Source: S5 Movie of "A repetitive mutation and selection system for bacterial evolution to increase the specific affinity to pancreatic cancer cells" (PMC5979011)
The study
The author mutates bacteria at random with UV light, then repeatedly discards those that bind normal human pancreatic duct cells (HPDE, immortalised) and keeps those that bind a pancreatic cancer cell line (MIA PaCa-2), and tests how the resulting strains interact with both cell types.

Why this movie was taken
The two cell types are normally grown in different media, so this movie and a companion with MIA PaCa-2 cells use identical conditions: glass coated with a fibronectin fragment (FN7-10), in Keratinocyte SFM with supplements. Here the cells are HPDE. The bacteria are BSUV9c, a cloned strain of motile, rod-shaped Bacillus subtilis after 9 cycles of UV and selection. Filmed before any washing or fixation. Single panel, transmitted-light (DIC) greyscale; no fluorescence is shown. Recorded for 4 min, played at 12x speed; 120 frames, so about 2 s apart (calculated). No clock or scale bar; scale not given.

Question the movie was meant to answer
How do the bacteria behave around HPDE cells in this shared medium, and do they attach to them, where, and for how long?

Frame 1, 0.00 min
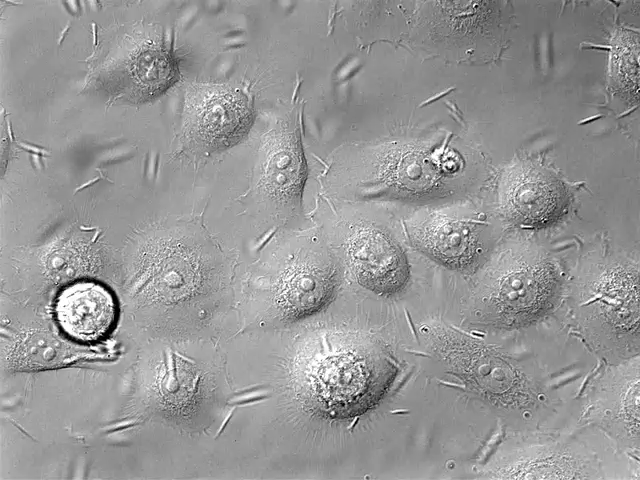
HPDE cells, an immortalised normal duct epithelium, share the medium with BSUV9c, a motile *Bacillus subtilis* strain selected against binding to these cells. The HPDE cells probably hold the FN7-10 coating through integrins, which recognise the RGD and synergy sites in this fragment, and actin then spreads them flat. *B. subtilis* normally swims with rotating flagella, alternating runs and tumbles, so it meets cell surfaces by chance; lasting attachment requires adhesion strong enough to resist flagellar thrust and Brownian motion. The movie tests whether such encounters end in release or in holding, and at which part of the cell.

Most HPDE cells are well spread and look intact, with clear nuclei, prominent nucleoli, granular perinuclear cytoplasm, thin lamellae and fine peripheral fibres that could be filopodia or retraction fibres. They stand singly or in loose groups, leaving cell edges and bare coating exposed to bacteria. One cell is round and refractile, either mitotic or detaching. Bacteria lie at several depths: blurred rods are above or below the focal plane, while sharp ones lie over cell bodies, along margins and on open substrate. Several rods touch cell edges or overlap cells, but a single frame cannot separate attachment from passage, or binding to the cell from binding to the coating.

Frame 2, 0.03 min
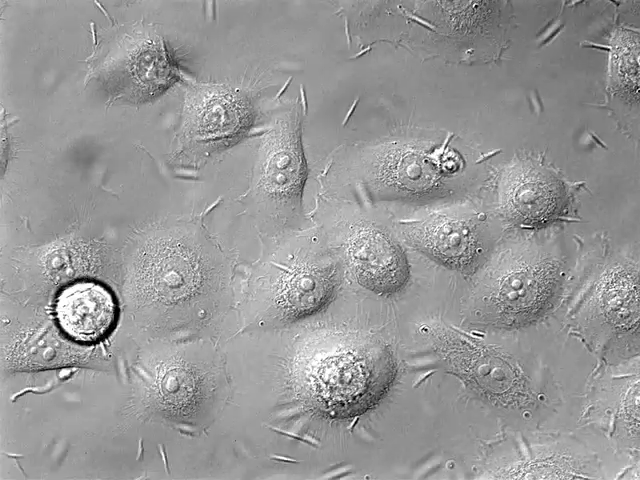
Most BSUV9c rods are swimming past the HPDE cells rather than holding on: within about 2 s, the rods over the nuclear region of the cell below and to the right of the round cell have gone, as have most of those on open coating. Their overlap in the first frame was therefore transit or very brief contact, as expected of flagellar swimming.

A minority stay in place, including a rod projecting from the margin of the upper right cell, others along cell edges, and one at the refractile body on a central cell. These are probably tethered, though 2 s cannot separate adhesion from a pause, or show whether the cell or coating holds them.

Bright material beside the round cell has gone, and a bright body with a long curved tail now lies below the neighbouring cell. It may be the same loose debris or bacterial chain, dragged by swimmers. The HPDE cells keep their shape, since spreading and retraction are usually slower.

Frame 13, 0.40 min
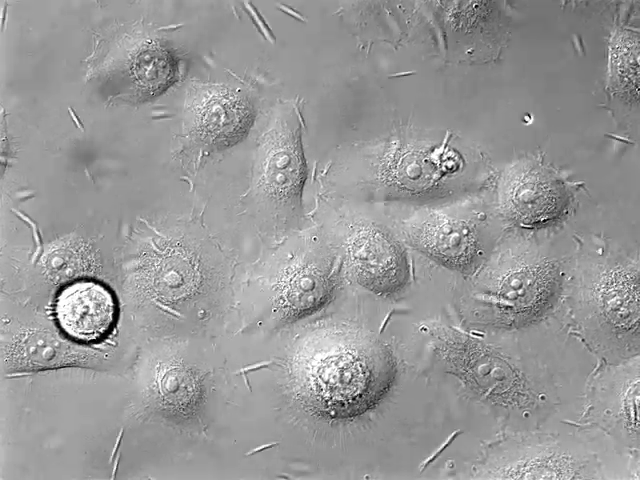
BSUV9c keeps meeting HPDE cells and mostly leaving them, while a few rods hold on. Most swimmers over cells and open coating are replaced within seconds, as expected if flagellar thrust carries them away before firm bonds form. Contacts can last longer without being permanent: a rod on the lower part of the cell with three nucleoli stays for several seconds, then is gone. The rod projecting from the upper right cell, earlier called probably tethered, has also left, so that hold was reversible at best.

In contrast, rods at the upper edge of the elongated cell, below the neighbouring right-hand cell and at the refractile body keep their positions for about 22 s. They are probably adherent, although the coating beneath the margins could be holding some of them, and the refractile body may be debris.

The tailed body has gone, which supports loose material. HPDE shapes are unchanged, and the round cell shows no division or respreading.

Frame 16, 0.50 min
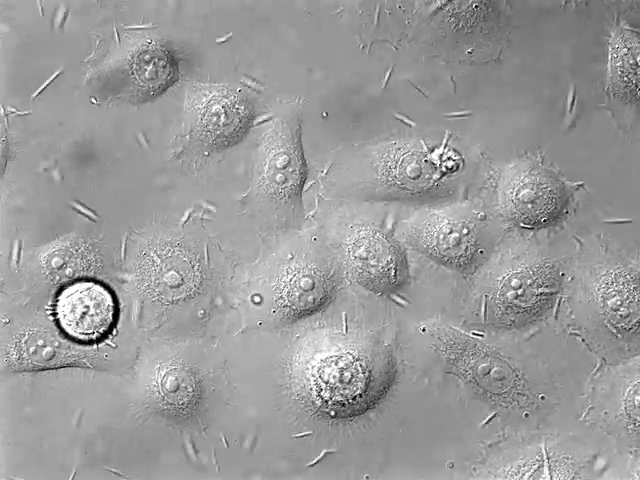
BSUV9c keeps touching HPDE cells without accumulating on them over these 6 s: new encounters are frequent, but most end within one 2 s step. Over the elongated cell, one rod crosses the nuclear edge, two others then lie over its flanks, and all are gone by the end. The rod over the cell with several nucleoli also leaves and others take its place, so the exposed cell body probably offers few bonds that outlast flagellar thrust.

The same few rods still hold, at the elongated cell's upper edge, below the right-hand cell and at the refractile body, now for roughly 28 s. Such persistence amid this traffic favours real adhesion, though the marginal rods could still be held by the coating.

One newcomer points end-on at the upper margin of the large domed cell and stays for at least 2 s, perhaps tethered by one pole or only pausing. A second rod now meets the refractile body, too recently to call attached. HPDE shapes are unchanged.

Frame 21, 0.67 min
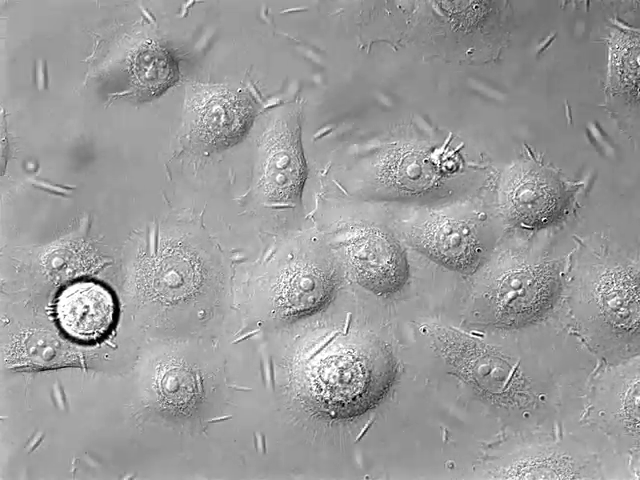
BSUV9c still sorts into many fleeting contacts and very few lasting ones. A group of rods reaches the cell with several nucleoli, one lying sharply across its body, and within about 2 s all have left, so even a close encounter with the cell body rarely becomes a hold. The rods flanking the cell below the right-hand one have also gone.

The newcomer at the upper margin of the domed cell is now more than a pause: it has stayed for about 10 s and ends slightly tilted, its lower end nearly in place. That pivoting suggests a tether at one pole, though to cell edge or coating is unclear. The rods at the elongated cell's upper edge, below the right-hand cell and at the refractile body persist, now for about 38 s.

The second rod at the refractile body left within 2 s and another has since arrived, so this site also allows brief contacts. Rods newly lying over the domed cell and the elongated cell's nucleus cannot yet be called attached. HPDE shapes are unchanged.

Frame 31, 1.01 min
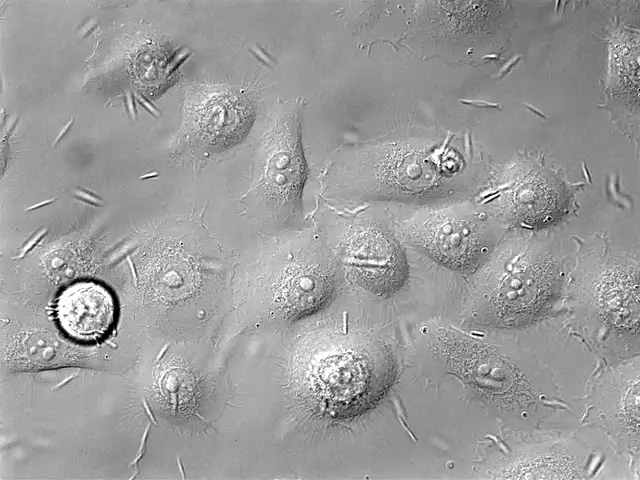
BSUV9c begins a possible new hold on an HPDE margin while most body contacts still break. On the side of the right-hand cell facing the cell with the refractile body, one rod settles from 0.77 min and a second lies parallel to it from 0.87; the pair has kept its place for about 8 s. Both probably adhere to thin lamella, although the coating could contribute. Rods also recur at this cell's outer edge, but their changing angles could mean pivoting or replacement.

The domed cell's marginal rod has now held for about 32 s and alternately tilts and straightens, strengthening the case for a one-pole tether. The three older holds, including the rod lying along the right-hand cell's lower margin, persist at about 1 min. By contrast, the rods over the domed cell and the elongated cell's nucleus left within seconds. The rod now crossing a central cell's nucleus is too recent to call attached.

HPDE outlines are unchanged; peripheral fibres look clearer only because fine image detail is refreshed at this frame, so this is not protrusion growth.

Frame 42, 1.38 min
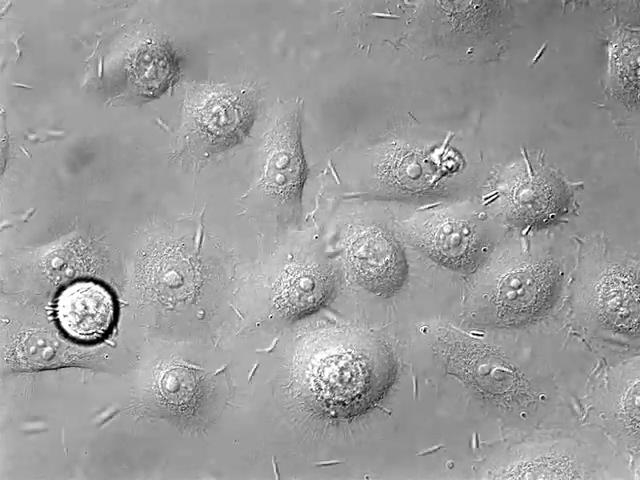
BSUV9c holds on this surface are graded rather than all-or-none, and even a long tether can fail. The domed cell's marginal rod stays until about 1.21 min, then is gone by 1.24, after roughly 44 s. Its pivoting fits a bond at one pole that thrust or thermal motion eventually broke, though the rod may also have been held by coating.

One of the three oldest holds now loosens. The rod that had lain along the right-hand cell's lower margin since the first frame, for about a minute, swings outward within about 4 s and then changes angle around an almost fixed inner end. This is probably the same bacterium losing contacts along its length and keeping one near a pole, though replacement within a 2 s step is possible. The parallel pair has now held for about 30 s with little rotation, which suggests several contacts along each rod. The rods at the elongated cell's upper edge and the refractile body persist at about 83 s.

The rod over the central cell's nucleus left within 4 s, and two groups visiting the cell with several nucleoli also left. HPDE shapes are unchanged.

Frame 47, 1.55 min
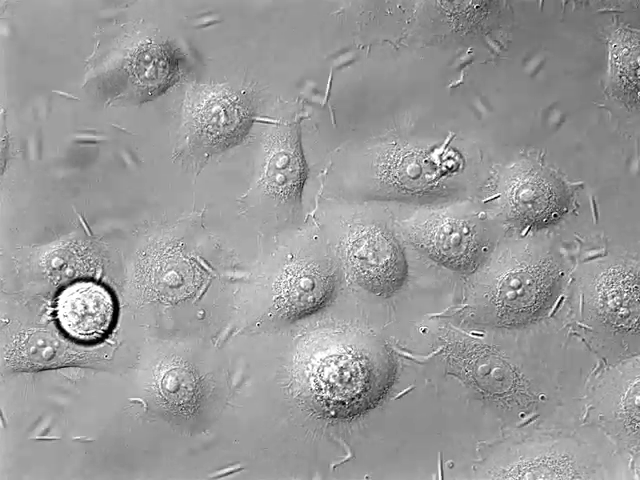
One member of an apparently stable BSUV9c pair now lets go of an HPDE cell. On the right-hand cell's margin, the parallel rods stay together until 1.48 min, but only one remains from 1.51, after roughly 36 s. Lying flat with little rotation therefore does not make a hold permanent, and the partner's departure has not dislodged the remaining rod. The rods at the elongated cell's upper edge and the refractile body, and the pivoted rod at the right-hand cell's lower margin, also persist.

A new hold starts at the same time: on the outer flank of the cell below the right-hand one, previously visited only in passing, a rod arrives by 1.45 min and settles into a tilted position.

The round HPDE cell deserves more attention than earlier notes gave it: several short projections cross its rim. One appears on its upper side by 1.45 min and remains, while one on its right disappears by 1.51; another, at its lower right, does not change. The quick turnover suggests that the first two are rods held by one pole rather than retraction fibres, though the others are uncertain. Perhaps rounding exposes more surface to swimmers.

The rod over the elongated cell's nucleus has left. Rods converging on the cell beside the round one have only just arrived.

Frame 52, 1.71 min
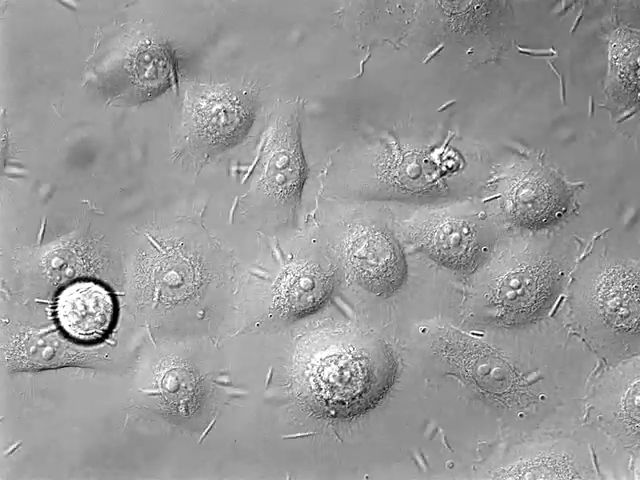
The longest hold by BSUV9c so far on an HPDE margin fails: the rod that had swung onto one pole at the right-hand cell's lower margin is still there at 1.61 min but gone from 1.65, after about 97 s in place, first lying along the edge and then pivoting. A swimmer reaches that margin just beforehand, so a knock may have helped, although an adhesive bond already loosened to one pole could simply have given way. The surviving member of the former pair on the same cell stays in place, now for roughly 54 s, as do the rods at the elongated cell's upper edge, at the refractile body and, since 1.45 min, on the outer flank of the cell below the right-hand one.

Projections around the round cell keep changing number and position within seconds, which strengthens the view that several are briefly tethered rods; the one at its lower right persists. Rods that had converged on its neighbour left within 2 s. In open medium, linked rods bend into a hook and then unfold, probably unseparated daughters of recent divisions. HPDE shapes are unchanged.

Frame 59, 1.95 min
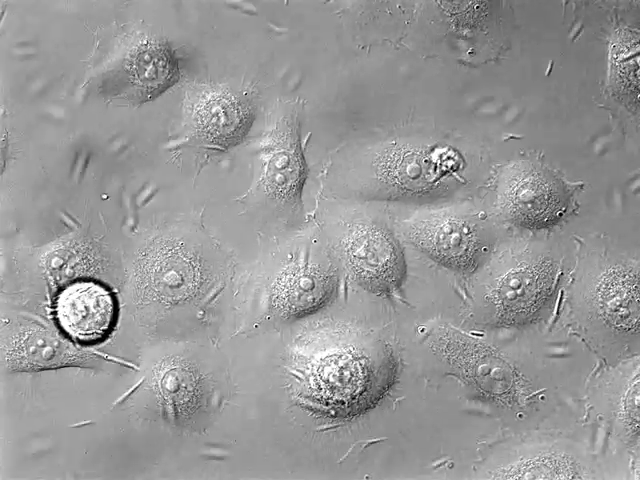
BSUV9c loses three more long holds in these 14 s. The surviving rod of the right-hand cell's former pair is last seen at 1.71 min and gone by 1.75. The rod at the refractile body, which had kept one place and angle since the first frame, is still there at 1.75 and gone by 1.82, just after other rods crossed it at 1.78, so even about 105 s without visible pivoting did not make a hold permanent. At the round cell's lower right, a short projection present since 0.13 min shortens and is gone by 1.95; its rod-like end and abrupt loss suggest a bacterium held by one pole and seen foreshortened.

The rod on the outer flank of the cell below the right-hand one stays, but at 1.85 min it shifts within one step to a steeper angle, which it keeps, with other rods passing beside it. Its contacts have probably been rearranged. Only the rod at the elongated cell's upper edge has kept both place and angle throughout, now for nearly 2 min.

At the refractile body, a different rod now points out below. Short rods repeatedly gather on the round cell's outer side, and a linked pair extends from its base, too recently to call attached. Rods over other cell bodies mostly leave within 2 s. HPDE shapes are unchanged.

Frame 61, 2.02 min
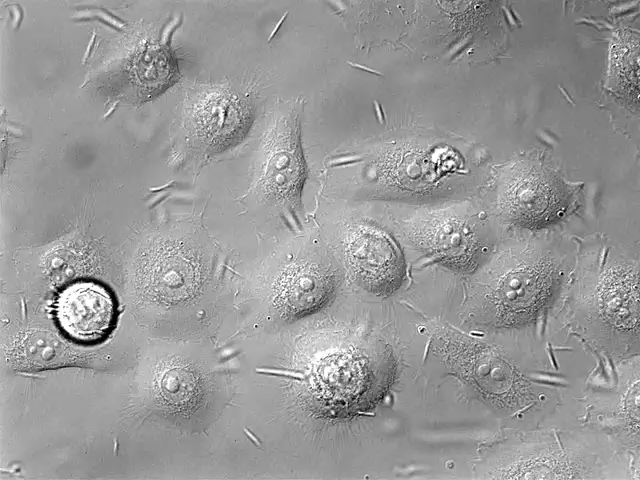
BSUV9c now loses its hold on the outer flank of the cell below the right-hand HPDE cell. The rod there is still present and steep at 1.98 min and gone by 2.02, after about 32 s at this site. Its shift in angle some 8 s earlier suggests that its contacts had already been reduced, and the remainder then gave way, perhaps to its own thrust or Brownian motion. A similar rod lies just beyond that cell's lower edge, but at 2 s spacing it cannot be identified as the escapee.

The rod at the elongated cell's upper edge still keeps its place and angle, so it is probably bound at several points, to cell edge or coating.

At the refractile body, the rod pointing out below is replaced by a shorter sideways projection, through pivoting or exchange. The linked pair at the round cell's base left within 2 s, while short rods still crowd its outer side. A rod meeting the domed cell end-on and another lying along its lower edge are too recent to call attached. HPDE shapes are unchanged.

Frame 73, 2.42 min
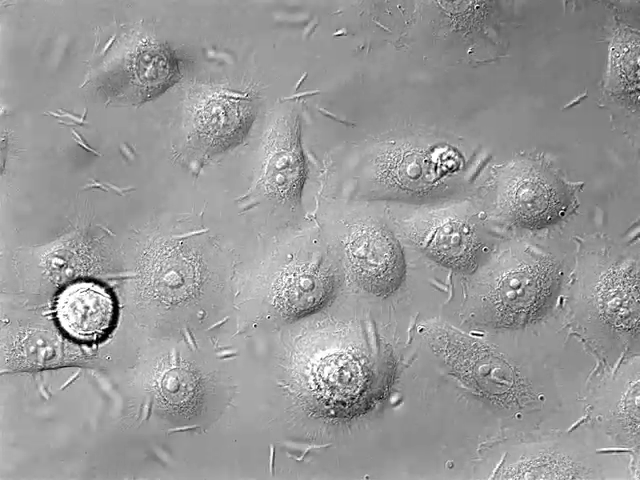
BSUV9c renews its short holds at HPDE edges, while contacts with spread cell bodies still fail. On the outer flank of the cell below the right-hand one, the site emptied by 2.02 min is occupied again by 2.32: a short, upright profile, about half a rod long, that keeps its place for the last 6 s. It is probably a rod standing on one pole and seen foreshortened, at almost the same spot as the lost one.

On the round cell, a projection appears on the lower rim by 2.15 min and is still there at 2.35. The short projections on its outer side, there since the beginning, change in number and apparent length but do not build up; fewer and longer ones remain at the end. Many are probably rods held by one pole, though individuals could be exchanging and some projections could be retraction fibres. Rounding may alter the exposed surface, but one such cell cannot establish a preference.

The domed cell's end-on visitor left within 2 s, and the rod along its lower edge left after about 4 s; the refractile body ends with no clear projecting rod. Only the rod at the elongated cell's upper edge remains fixed, for about 2.4 min. Its lack of movement fits multipoint adhesion, but could also mean a nonmotile bacterium or debris. HPDE shapes are unchanged.

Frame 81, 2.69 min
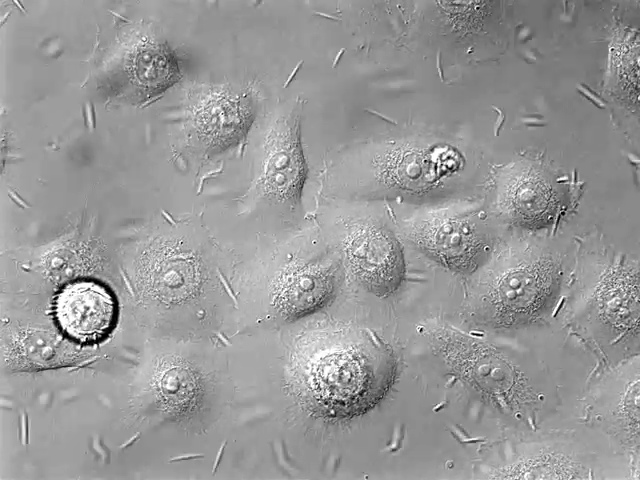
BSUV9c consolidates its new hold on the HPDE flank below the right-hand cell, suggesting that some edge sites capture rods repeatedly. The short, upright profile there lies down to full rod length at 2.55 min while its upper end stays almost where it was. A second rod lies beside it from about 2.55 to 2.62 min, and one tilted rod remains at the end. This is probably one rod tipping over about an anchored pole, although exchange is possible, and either cell edge or coating could provide the bond.

Spread cell bodies still fail to retain visitors: sharp rods over an oval cell and then over the narrow cell's nucleus each leave within about 4 s or less. Rods reaching the refractile body also leave, so it no longer looks like a lasting anchor.

On the round cell, longer projections give way to many short ones along its outer and lower rim, consistent with tethered rods pivoting or exchanging. The rod at the elongated cell's upper edge remains fixed, now for about 2.7 min. New arrivals beside the right-hand cell cannot yet be called attached. HPDE shapes are unchanged.

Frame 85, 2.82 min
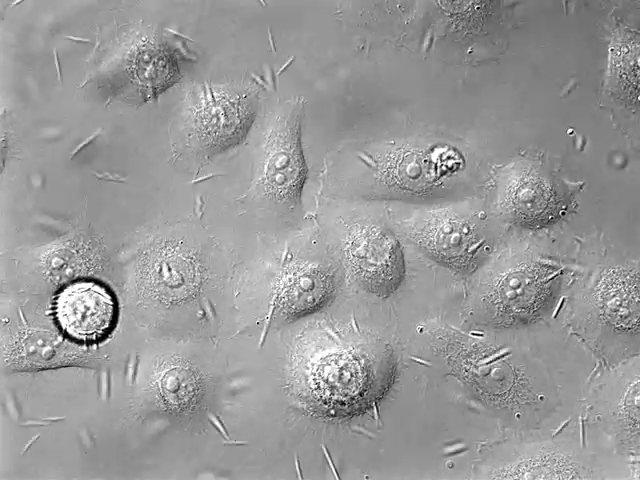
One BSUV9c rod on an HPDE margin now looks steadily held. On the outer flank of the cell below the right-hand one, the tilted rod keeps both place and angle for these 8 s, with its upper end still at the spot where it was first caught. A second contact along its length, with cell edge or coating, would explain the steadiness, but so would a one-pole tether whose flagella are stalled or pressing it down. A group of swimmers reaches the same cell's margin just above it at the end without having shifted it.

The new arrivals beside the right-hand cell left within 2 s, confirming brief visits. Rods now over the elongated cell's nucleus, the nucleus of the cell beside the round one, and the flank of the cell with several nucleoli have only just arrived.

The elongated cell's fixed rod persists at about 2.8 min; a fine fibre meets its inner end and may help hold it. The round cell's outer and lower rim stay crowded. HPDE shapes are unchanged.

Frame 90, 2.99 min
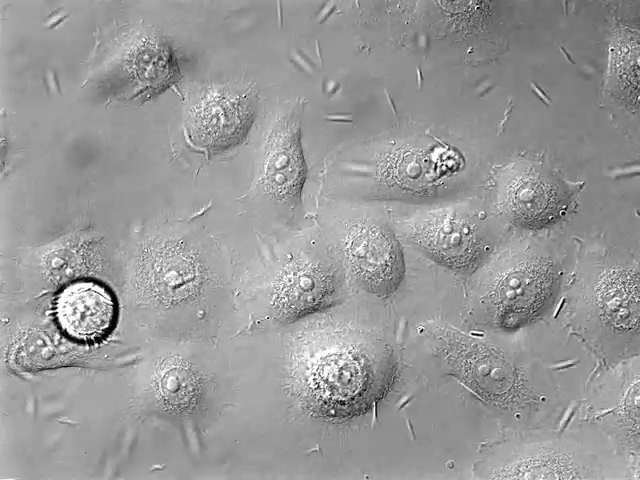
BSUV9c has gained at least one more hold on an HPDE margin, while contacts with cell bodies keep failing. At the domed cell's lower edge, a rod projecting outward since 2.82 min keeps its inner end in place for these 10 s while its outer end swings, even as other rods arrive beside it around 2.96 min. It is probably tethered by its inner pole, to cell edge or coating.

On the outer flank of the cell below the right-hand one, the tilted rod keeps its place and angle, now for about 20 s, although swimmers come alongside it at 2.86 and 2.96 min. Whether it has one contact or several remains open. The elongated cell's fixed rod persists at about 3 min.

The rods over the elongated cell's nucleus left within 2 s, and later visitors also passed. A rod along that cell's opposite edge, a bent linked pair against an upper left cell and a rod at the refractile body have only just arrived. A dark, blurred patch over the lower margin of the cell below the right-hand one is also new. The round cell's rim stays crowded; HPDE cells show no sustained shape change.

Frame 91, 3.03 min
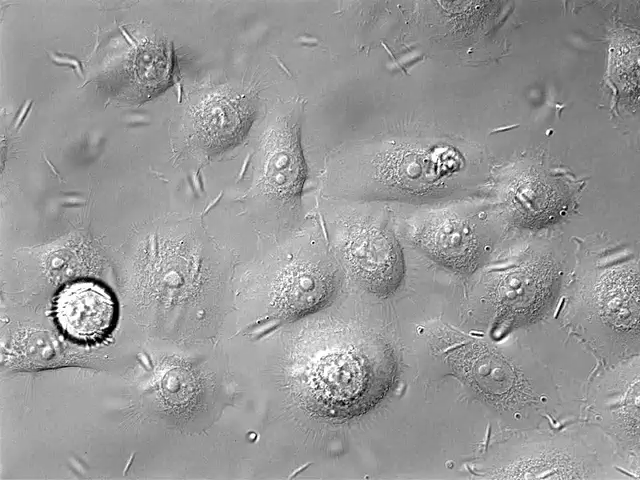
A BSUV9c rod probably tips up against the lower margin of the HPDE cell below the right-hand one. The blurred patch seen there at 2.99 min becomes, within about 2 s, a smooth U-shaped outline pointing toward the elongated cell, several times wider than a rod in focus. Bacteria tilted steeply out of the focal plane would give such broad, rounded profiles, and defocused swimmers elsewhere in the field also look thick and round. A bleb, in which pressure lifts membrane that has come loose from the actin cortex, could also appear this fast, so one frame does not exclude it, but nothing else suggests that this cell has changed shape.

The domed cell's lower-edge rod is gone after about 10 s, so that hold was reversible. The rods at the elongated cell's opposite edge and the refractile body, and the linked pair, also left within 2 s. The elongated cell's fixed rod and the tilted rod on the neighbouring cell's outer flank persist, the latter for about 42 s since it first appeared. New rods over the right-hand cell's nucleus and the elongated cell's upper end have only just arrived.

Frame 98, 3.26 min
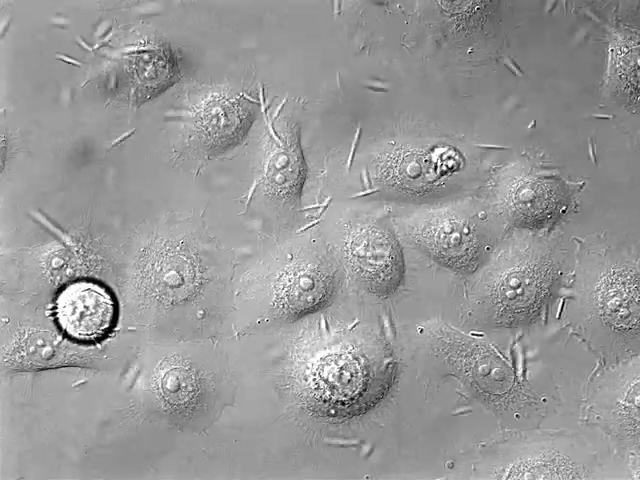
The broad profile at the lower margin of the cell below the right-hand HPDE cell behaves like a BSUV9c rod, or linked pair, held near one pole and tilting out of focus. It alternates between a rounded and a V-shaped outline around an almost fixed tip until about 3.16 min, shows a slender in-focus segment at 3.19, points downward at 3.23 and is gone by 3.26, leaving the margin smooth. Membrane blebs do not swing, and in other cells they take roughly 1 to 2 min to retract (PMC4632591). The cell therefore did not change shape here, and the bacterium was held for some 12 s.

The rod on this cell's outer flank stays in place, now for about 56 s, but turns upright around 3.16 to 3.19 min and tilts back while its upper end hardly moves. That favours anchoring at one pole over the second contact that its earlier steadiness had allowed. The elongated cell's fixed rod persists at about 3.26 min.

The round cell's lower rim now carries fewer projections, supporting reversible tethering. Visitors to the right-hand cell's nucleus left within 2 s, and rods, some linked, clustering around the narrow cell have only just arrived.

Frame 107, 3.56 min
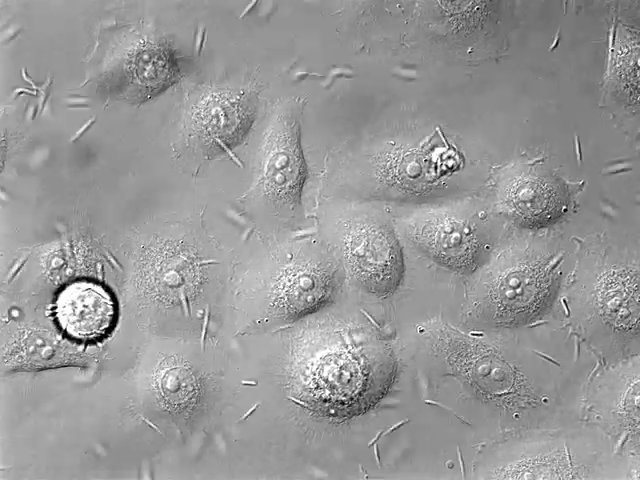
BSUV9c gains one short-term hold beside the round HPDE cell, while its two older marginal holds survive in different ways. A rod projecting from the round cell's upper rim is present by 3.43 min and keeps its place and nearly its angle for about 8 s. It is probably tethered, though it overlaps the neighbouring spread cell, which could be holding it instead.

On the outer flank of the cell below the right-hand one, the rod swings through upright and ends tilted the opposite way, after roughly 75 s at this site. Its upper end has stayed at the same spot throughout, so it is probably tethered there by one pole. The elongated cell's rod stays fixed, now for about 3.56 min.

Elsewhere, traffic still outpaces adhesion. The cluster around the narrow cell dispersed within 2 s, and later visitors left too. A long rod, or linked pair, at the domed cell's edge at 3.50 min is gone by 3.56. Rods meeting the refractile body now are too recent to call attached. HPDE shapes are unchanged.

